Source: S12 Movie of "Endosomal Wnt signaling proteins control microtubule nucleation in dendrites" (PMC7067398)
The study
The authors image sensory neurons (class I dendritic arborization neurons, mainly ddaE) in the body wall of living third-instar Drosophila larvae, and ask how microtubule nucleation is organised in dendrites and whether Wnt signalling proteins such as dishevelled (dsh) have a part in it.

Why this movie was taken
It pairs a dsh marker with a marker of growing microtubule ends. UAS-dsh-GFP reports dsh; UAS-EB1-TagRFPT (red, very dim) labels growing microtubule plus ends, seen as moving comets, over a diffuse background. No RNAi, mutation or injury is stated. Single merged confocal panel of a dendrite region (the exact neuron is not stated for this movie). The channels were scanned simultaneously at raised laser intensity, so red and green bleed through at the dsh spots; overlapping colour there is not evidence of colocalisation. Arrows were added by the authors; the red arrow at the start marks a dsh spot. About 1 s per frame, printed clock 0 to 152 s. Scale bar 2 µm.

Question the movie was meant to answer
Where do EB1 comets appear in this dendrite region, and how do they move, relative to the dsh spots?

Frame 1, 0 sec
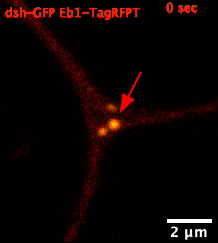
This is a branch point of a sensory-neuron dendrite, where three branches meet in a widened triangular junction. The neuron keeps its dendrites supplied with microtubules without relying on a centrosome, so new ones must be started locally. Work in other Drosophila dendrites finds the nucleator γ-tubulin concentrated at branch points, and mature dendrites there mostly hold microtubules with plus ends pointing toward the cell body. EB1 binds the fresh cap of a growing plus end and drops off when growth stops, so a comet reports growth and its direction. A comet first appearing at a site could mean nucleation, but also regrowth of an existing microtubule or an end coming into focus. Dsh, a Wnt-pathway scaffold, is being tested as something that might position nucleators.

At the start, dsh is concentrated in three compact spots within the junction, the strongest near the mouth of one branch and all within about a micrometre of each other. They are probably dsh assemblies or dsh on membrane compartments; their EB1-channel signal is uninformative because of bleed-through. EB1 is otherwise mostly diffuse through all three branches. A faint speck beside the strongest dsh spot could be a plus end, but only movement would show that. Which branch leads to the cell body is not evident.

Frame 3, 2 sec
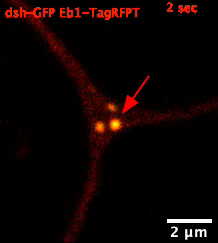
The dsh assemblies are separate bodies that can move independently within the junction. Over two seconds, the smaller spot deeper in the junction shifts by about 0.2 µm and swings around its brightest neighbour, leaving a clearer gap between them. The other two spots barely move, so drift of the whole dendrite cannot explain the change. Roughly 0.1 µm/s is slow for a sustained motor run. A loosely tethered particle being jostled by cytoplasm, or a small membrane compartment tugged briefly by motors, would fit better, but two seconds cannot separate these. The slight brightening of the spots may be only a focus change.

No clear EB1 comet has left the dsh cluster yet. The faint speck beside the strongest spot has not become a moving track, which weakens the idea that it was a growing plus end. EB1 otherwise remains diffuse in all three branches, so nothing so far indicates microtubule growth from these spots.

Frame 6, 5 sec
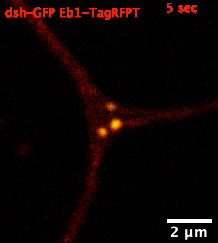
The deep dsh assembly swings back, so its motion is a small reversible excursion rather than a journey through the junction. It moves about 0.2 µm toward the mouth of the neighbouring branch and by 5 s is almost where it began, having stayed 0.6 to 0.7 µm from the strongest spot while the other two hardly moved. A return along the same arc fits jostling on a loose tether better than steady pulling by a motor.

Microtubules are probably now growing into two branches. In the branch nearest the deep assembly, an EB1 patch about 1.2 µm from the strongest dsh spot at 3 s lies nearly 1.7 µm away by 5 s. Along one edge of the branch beside the strongest spot, a streak less than 1 µm long brightens, with its densest EB1 about 0.6 to 0.7 µm from that spot at 4 to 5 s. Each could be a plus end leaving the junction, but over two or three seconds the second could also be EB1 weakly decorating a bundle or that edge coming into focus. Neither shows where its microtubule began.

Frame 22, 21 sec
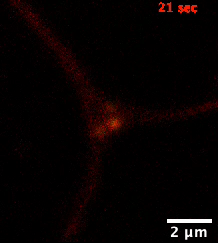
Microtubules are now growing out of the junction into two branches. In the branch beside the strongest dsh spot, EB1 forms a recognisable comet that advances from about 1.2 µm at 8 s to nearly 4 µm from that spot by 18 s, about 0.25 µm/s, and reaches the edge of view by 20 to 21 s. In the branch nearest the deep spot, the EB1 patch seen from 3 s also keeps advancing, to about 2.8 µm by 12 s and nearly 5 µm by 21 s, roughly 0.2 µm/s. Such steady advance supports growing plus ends rather than static bundles. The first traces back to the edge of the strongest dsh spot, the other only to within about a micrometre of the cluster. Local nucleation would fit, but regrowth of existing microtubules there would look the same. Only one branch can lead to the cell body, so at least one of these ends is growing away from it, against the usual dendrite polarity.

A fainter EB1 density shifts along the thickest branch toward the junction, from roughly 4.6 to 3.1 µm between 11 and 21 s, and could be an incoming end. The three dsh assemblies keep their arrangement. Spots and dendrite blur and dim together, so focus loss is likelier than dsh dispersal.

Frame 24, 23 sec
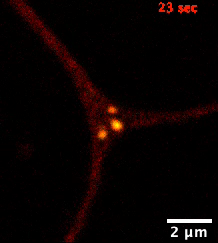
The dsh assemblies have persisted as three discrete bodies, so their earlier fading was not dispersal. All three sharpen again within two seconds, with the same one strongest and their spacing unchanged at about 0.7 to 0.8 µm between neighbours. Diffuse EB1 in every branch recovers with them, as expected when the dendrite returns to focus. Dissolved assemblies would be unlikely to reform so fast in the same arrangement. The cluster shifts slightly together with the branches, so this is movement of the tissue, probably a small body-wall movement, rather than transport of dsh. Their stable spacing suggests the assemblies are now held in place within the junction, though by what is unknown.

The two earlier outgrowths have reached the edge of view in their branches, and no new comet leaves the dsh cluster. In the thickest branch, the faint EB1 density is still drawing closer, at about 2.9 µm from the strongest spot, which makes an incoming plus end more likely. Growth out of this junction has now happened twice beside dsh, but two events do not link dsh to nucleation.

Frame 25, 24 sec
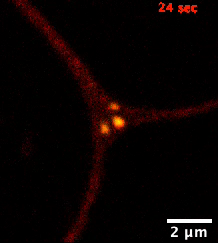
The whole dendrite is still being carried by a small movement of the body wall, and the dsh assemblies ride with it. The two spots nearest the branch mouth shift together by about 0.15 µm in one second and stay about 0.7 µm apart, while the junction and even a faint patch of signal outside the dendrite move the same way. Transport along microtubules would not move all of these together.

The deep dsh assembly goes about 0.1 µm further than its neighbours, closing slightly on the brightest one. It may be more loosely held, as its earlier swing suggested, but a step this small could also come from the tissue moving during the scan.

No comet leaves the dsh cluster during this second. The EB1 density in the thickest branch, about 2.8 µm from the strongest spot, is the only one still tracking, toward the junction, so it adds nothing for or against microtubules starting at dsh.

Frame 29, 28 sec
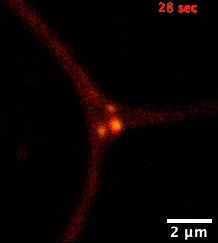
The three dsh assemblies stay held in their places in the junction while the body wall moves the dendrite again, this time partly in depth. All three blur and fade over two to three seconds, the one on the far side of the strongest from the deep spot almost disappearing, then return by 28 s, still somewhat dimmer. They have shifted together by about 0.15 to 0.2 µm, and the branches blur with them, so a focus change explains this better than dsh dissolving and reforming. The deep assembly still sits about 0.7 µm from the strongest one, which weakens the earlier suggestion that it is more loosely held.

A plus end is growing into the junction along the thickest branch. Its EB1 density moves from about 2.8 µm from the strongest dsh spot at 24 s to about 1.7 µm at 28 s, just where the branch enters the junction, continuing the earlier slow approach. Within the junction, EB1 also looks raised around the strongest dsh spot from 26 to 28 s, before this end arrives. That could be a second growing end there, but blur and bleed-through make it uncertain.

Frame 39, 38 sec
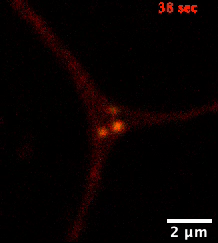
A further microtubule grows out of the junction, into the branch nearest the deep dsh spot and along the route of an earlier outgrowth. EB1 lies just beside the strongest dsh spot at 28 to 31 s, on the side facing that branch, is about 1 µm away at 33 s, and travels to about 2.2 µm by 38 s, roughly 0.25 µm/s. Meanwhile the end growing in along the thickest branch reaches the far dsh spot, about 1.1 to 1.2 µm from the strongest, at 29 to 31 s and is then lost. Since EB1 was already on the exit side while that end was still on the other, the two are probably different microtubules. The incoming one could still have passed on unseen, because bleed-through hides EB1 at the spots.

Plus ends have now left through two branches and entered through the third. Only one branch can lead to the cell body, and in class I neurons like ddaE most proximal dendritic comets run toward it (PMC7394546), so the thickest branch is probably not the one leading there.

The three dsh assemblies keep their arrangement; late dimming of spots and dendrite together is probably focus again.

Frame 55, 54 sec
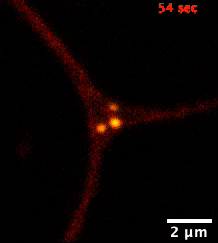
The microtubule growing into the branch nearest the deep dsh spot keeps extending, and its EB1 comet can be followed nearly to the edge of view. It lies about 2.6 µm from the strongest dsh spot at 40 s, 3.9 µm at 45 s and close to 5 µm by 48 s, still about 0.25 µm/s, so growth continues through changes of focus. From 49 s, EB1 again lines the edge of the other outgrowth branch, leading out from the strongest dsh spot. This could be renewed growth along that route, but without an advancing tip it could equally be weak labelling along a bundle, and does not count as another outgrowth.

The dsh assemblies remain held in the junction while the dendrite flexes around them. Deep and far spots fade at 46 s and again at 51 s, when the deep one also smears toward the strongest, yet all three return by 54 s still about 0.7 µm apart. Because the branches fade with them, focus is likelier than fusion or exchange of dsh. The cluster shifts roughly 0.2 µm, and the branch nearest the deep spot becomes more curved, so the body wall is probably deforming rather than simply sliding.

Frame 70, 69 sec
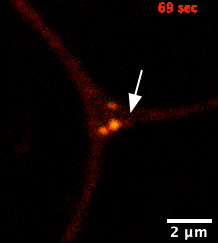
EB1 is again concentrated beside the strongest dsh assembly, possibly because a microtubule is starting or resuming growth there. By 69 s a short EB1-rich stretch reaches about 0.7 µm from that spot along the edge of the first comet's branch, where the authors' arrow points. It lies on the route lined with EB1 since 49 s, so a bundle is still possible. It abuts the spot, where bleed-through would hide an arriving end. Only outward advance would make it a new outgrowth.

The deep dsh assembly swings again, and further than at the start. Between 59 and 64 s it moves by about 0.3 µm around the strongest one while the far spot stays nearly in place, then swings back. This second reversal suggests a flexible tether rather than directed transport. At 69 s it sits closer to the strongest spot, at about 0.55 µm, and the far one sits further away, though tissue movement during the scan could contribute.

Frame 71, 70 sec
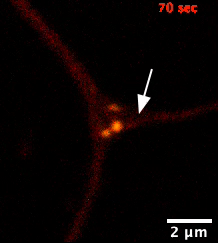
A microtubule may now be extending out of the junction along the first comet's branch. The EB1-rich stretch, which ended about 0.7 µm from the strongest dsh assembly, now continues as a thin, fainter line along the same edge to roughly 1.2 µm. The authors' arrow also moves outward, by about 0.3 µm relative to that spot, as expected if they are tracking a tip growing at the earlier comets' speed. However, the densest EB1 stays about 0.5 µm from the spot, with no separate comet head. One second of faint signal cannot rule out a bundle coming into focus, so this is still only a candidate second outgrowth along this branch, and its origin remains hidden by bleed-through.

The dsh assemblies do not travel with it. All three move about 0.15 µm in nearly the same direction, as does the patch outside the dendrite, so the body wall is carrying them. The deep assembly keeps its new, closer spacing of about 0.55 µm from the strongest.

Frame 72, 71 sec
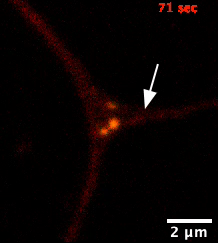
A microtubule now appears to be growing out along the first comet's branch, which strengthens the candidate second outgrowth there. The densest EB1, about 0.5 µm from the strongest dsh assembly a second ago, now lies about 1 µm away, and the EB1 beside the spot has thinned. Redistribution like this suits a plus end leaving the junction better than a static bundle. The dsh cluster and the patch outside the dendrite shift the opposite way, by roughly 0.1 to 0.2 µm, so the body wall is not carrying this EB1 outward. The step is larger than the 0.2 to 0.25 µm/s of the earlier comets predicts, but the comet is too diffuse to measure speed over one second.

If the advance continues, this branch will have received two outward-growing plus ends, hinting at a consistent local polarity. Both first became visible beside dsh, yet bleed-through still hides whether either started there. The dsh assemblies stay behind with nearly unchanged spacing, so dsh is not travelling with the growing end.

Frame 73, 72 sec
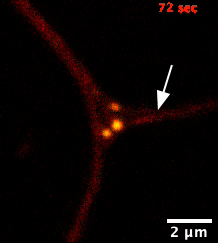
The microtubule end in the first comet's branch keeps growing outward, so I now accept it as a probable second outgrowth along this branch. EB1 condenses into a sharper stretch whose middle moves from about 1 to 1.2 µm from the strongest dsh assembly, with its leading part near 1.6 µm. The gap behind it widens a little, as expected if EB1 sheds from older lattice while the fresh cap advances. This step, about 0.2 µm in one second, fits the earlier comets better than the previous large one. The whole dendrite shifts about 0.15 µm the same way, but the advance remains when measured against dsh. Focus also improves, so the sharper EB1 need not mean more binding.

The dsh assemblies brighten with the branches and keep their spacing, again arguing for refocusing rather than recruitment. The growing end is leaving dsh behind. Two outgrowths along this branch favour a shared local polarity, while their origin beside dsh stays hidden.

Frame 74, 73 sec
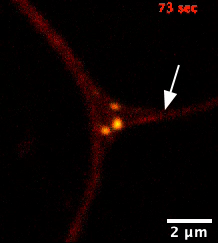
The microtubule in the first comet's branch is still extending away from the junction, which further supports a second outgrowth along it. Its EB1-rich stretch advances about another 0.1 to 0.2 µm, so its middle now lies roughly 1.3 to 1.4 µm from the strongest dsh assembly and its leading part near 1.7 µm. A single step this small is close to the noise, but it continues the same direction at a speed compatible with the earlier comets. EB1 has also become patchier, with a weak trail back toward the spot, which could be residual binding to older lattice or a neighbouring microtubule.

The dsh assemblies again stay behind. The deep one pivots by about 0.1 µm around the strongest at nearly constant spacing, in keeping with a flexible tether, although slight tissue motion during the scan could produce this too. The continued growth adds nothing about where this microtubule started.

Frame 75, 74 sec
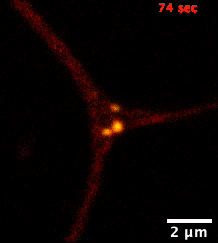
The microtubule in the first comet's branch keeps growing away from the junction. Its EB1-rich stretch now centres about 1.6 to 1.7 µm from the strongest dsh assembly, some 0.25 µm further out than a second ago, with its leading part near 2 µm. From 71 s this averages roughly 0.2 µm/s, close to the earlier comets, so I am now confident that this is a second outgrowth along this branch. The dendrite and the patch outside it shift by about 0.1 µm, but mostly across this branch, so tissue movement does not explain an advance along it. The authors' arrow is gone, yet EB1 gives no sign that growth has stopped. The stretch is broader and smoother, probably from motion or focus.

EB1 also gathers at the mouth of the other outgrowth branch, just past the deep dsh assembly and about 0.9 µm from the strongest. This may be another end starting out, but one frame shows no movement.

The dsh assemblies stay behind. The deep one closes to about 0.5 µm from the strongest, and their edges now touch. Slight blur and a loose tether could both contribute; two separate peaks remain, so this is not fusion.

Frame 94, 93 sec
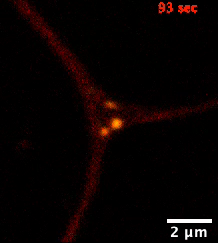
Microtubules grow out of the junction repeatedly, along both routes used before. The end in the first comet's branch runs on from about 1.7 µm from the strongest dsh assembly at 74 s to 2.9 µm at 80 s and about 4.4 µm at 86 s, near the edge of view, a steady 0.23 µm/s even as the dendrite dims. This long run rules out a static bundle as the explanation. At the same time a microtubule grows into the branch nearest the deep dsh assembly: its EB1 patch leaves the branch mouth, about 0.9 µm away, at 75 s, reaches about 2.1 µm by 79 s and nearly 3.5 µm by 84 s, and is near the edge of view by about 93 s. Two plus ends leaving by different branches within seconds of each other would suit several active start points, though regrowth of existing microtubules remains possible.

A further end probably follows the first comet's branch, as a compact EB1 patch about 1.4 µm from the strongest spot at 90 to 91 s lies nearly 1.9 µm away by 93 s.

The dsh assemblies stay in the junction. The deep one moves back to about 0.7 µm from the strongest by 80 s and then stays nearby, confirming they had not fused and fitting a loose tether.

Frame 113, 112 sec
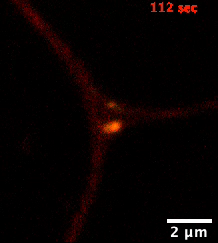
The plus end that appeared at 90 s in the first comet's branch is confirmed as another outgrowth. Its EB1 moves from about 1.9 µm from the strongest dsh spot at 93 s to nearly 2.7 µm at 95 s, roughly 0.3 µm/s, then becomes faint and patchy beyond 3 µm. This is the third outward end along this branch, which strengthens the idea of a repeatedly used route and a shared local polarity. No other comet leaves the junction in this interval.

The two neighbouring dsh assemblies are drawing together, and by the end they look like one elongated body. The deep one is about 0.6 µm from the strongest at 93 s, 0.5 µm at 106 s, 0.45 µm at 109 s and 0.35 µm at 112 s. Defocus contributes, as the far assembly and the branches dim over the last seconds, but blur alone should not steadily shorten the spacing. The far assembly stays apart, even slightly further from the strongest, so the junction is not simply being compressed evenly. The pair separated after an earlier approach, so a flexible tether remains likelier than fusion; renewed separation would test this. A faint speck near the base of the thickest branch, clearest at 102 s, barely advances and gives dsh signal too, so it is a weak dsh spot rather than a comet.

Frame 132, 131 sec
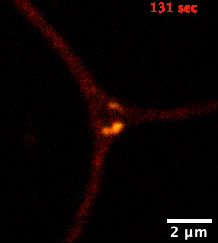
A microtubule is starting out along the branch nearest the deep dsh assembly, for the fourth time in this movie. From 118 to 123 s, EB1 is dense beside the strongest assembly on the side facing that branch and creeps outward by a fraction of a micrometre. It is briefly weak, then an EB1 patch at the branch mouth moves from about 0.8 µm from the strongest spot at 127 s to about 1.4 µm at 131 s. One end that paused near dsh before growing away would fit, as would two separate ends.

The two neighbouring dsh assemblies have not fused. They separate again, from about 0.4 µm at 115 s to a clear gap of about 0.6 µm at 118 s, then stay roughly 0.5 to 0.6 µm apart, still touching. They blur together only briefly at 128 s, when the branches blur too. This second approach and separation meets the test set earlier and favours a loose tether holding the deep one near the strongest. The far assembly stays in place but is elongated along the junction edge, possibly two unresolved bodies or dsh on a stretched membrane compartment. The weak fourth dsh spot at the base of the thickest branch keeps its place.

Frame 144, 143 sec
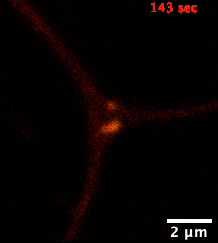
The microtubule that set out at 127 s keeps growing along the branch nearest the deep dsh assembly. Its EB1 patch moves from about 1.4 µm from the strongest dsh spot at 131 s to 2.2 µm at 137 s and nearly 2.9 µm at 140 s, somewhat under 0.2 µm/s, so it is a little slower than the earlier ends. After that it is too faint to follow as the dendrite slips out of focus, which does not show that growth stopped. EB1 is also slightly denser further out along the first comet's branch at 131 to 133 s, but it does not advance and evens out by 135 s, so it is not another outgrowth.

The dsh assemblies stay in the junction while the end leaves. The deep assembly remains about 0.5 µm from the strongest through 135 s. The pair blurs into one elongated body at 137 to 139 s, shows two lobes again at 141 s, and merges once more by 143 s. With the branches fading and softening at the same time, this gives no support for fusion and still suits a loose tether. The far assembly loses its extension toward the first comet's branch and looks more compact; a fainter second body there may simply have left focus. Photobleaching could add to the dimming.

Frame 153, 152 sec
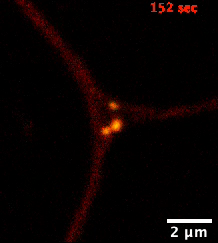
The dsh assemblies outlast the loss of focus as three separate bodies. They blur together at 146 s and again at 150 s, when the branches blur too, yet by 152 s the deep and strongest assemblies are two sharp peaks about 0.5 µm apart, still touching. Real merging and splitting this fast is unlikely, so they remain neighbours, probably loosely tethered. Their strong recovery shows that focus, not photobleaching, caused most of the earlier dimming. The far assembly is compact even when sharp, which weakens my suggestion that it held two bodies, and the weak fourth spot is still faintly present near the base of the thickest branch.

The last outgrowth can no longer be followed, and no new comet appears, though the blur could hide one. The movie therefore ends with seven outgrowths, three along the first comet's branch and four along the branch nearest the deep assembly, and one end growing in along the thickest branch. The outgrowths first become visible within about 0.5 to 1.4 µm of the strongest dsh spot. That fits local nucleation at a branch point containing dsh, but regrowth or ends passing through would look similar, and the movie does not test whether dsh is needed.

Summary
The neuron must start dendritic microtubules without a centrosome, and this movie follows one branch point where that could happen. EB1 marks growing plus ends, and dsh forms three compact assemblies, with a weak fourth at the base of the thickest branch, that stay in the junction for all 152 s. Seven microtubule ends grow out of the junction at roughly 0.2 to 0.3 µm/s. Three enter the branch beside the strongest dsh assembly (about 4 to 20 s, 69 to 86 s and 90 to 97 s). Four enter the branch nearest the deep assembly (3 to 22 s, about 30 to 48 s, 75 to 93 s and 127 to 140 s). One end grows in along the thickest branch and is lost beside the far dsh assembly at about 31 s. The outgoing ends leave dsh behind, so dsh behaves as a resident of the junction rather than plus-end cargo. The deep assembly repeatedly nears and leaves the strongest without fusing, probably on a loose tether. Body-wall movement shifts and defocuses the dendrite, which explains most of the fading.

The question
EB1 comets appear at this branch point again and again. The outgoing ones first become recognisable within about 0.5 to 1.4 µm of the strongest dsh assembly and move away along two of the three branches, while dsh stays put. The outgrowth the authors mark shows this best: EB1 lies beside the strongest assembly at 69 to 70 s, is about 1.7 µm away at 74 s, 2.9 µm at 80 s and 4.4 µm at 86 s. The only comet seen in the thickest branch (about 11 to 31 s) moves toward dsh. The starting points are not resolved, because bleed-through hides EB1 at dsh, so nucleation, regrowth and passing ends remain possible. The outgrowth at about 30 s already shows on the exit side while the incoming end is still on the other, which makes passage unlikely in that case. Dim EB1 and defocus may hide other comets. With no loss of dsh, the movie cannot show that dsh is needed.

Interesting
1. The deep dsh assembly swings around the strongest, with spacing changing between about 0.3 and 0.75 µm. They may be linked, or sit on neighbouring membrane compartments. I am moderately sure of the relative motion, less so of a tether. Imaging dsh with an endosome marker in fast z-stacks, then depolymerising microtubules, would test this.

2. Outgrowths enter two branches, so at least three of the seven ends grow away from the cell body, against the usual mature dendrite polarity; in class I neurons like ddaE nearly 90% of proximal dendritic comets run toward it (PMC7394546). The one comet in the thickest branch grows into the junction, so that branch is probably distal and one of the other two leads to the cell body. The first point is fairly secure, the second a guess from one comet. A wider view locating the cell body would settle it.

3. Both exit branches are reused, three and four times in two and a half minutes, possibly reflecting lasting nucleation sites or microtubules repeatedly regrowing. The repetition is fairly secure, its cause is not. Imaging EB1 with labelled tubulin and γ-tubulin, using spectrally separated dsh, could distinguish them.

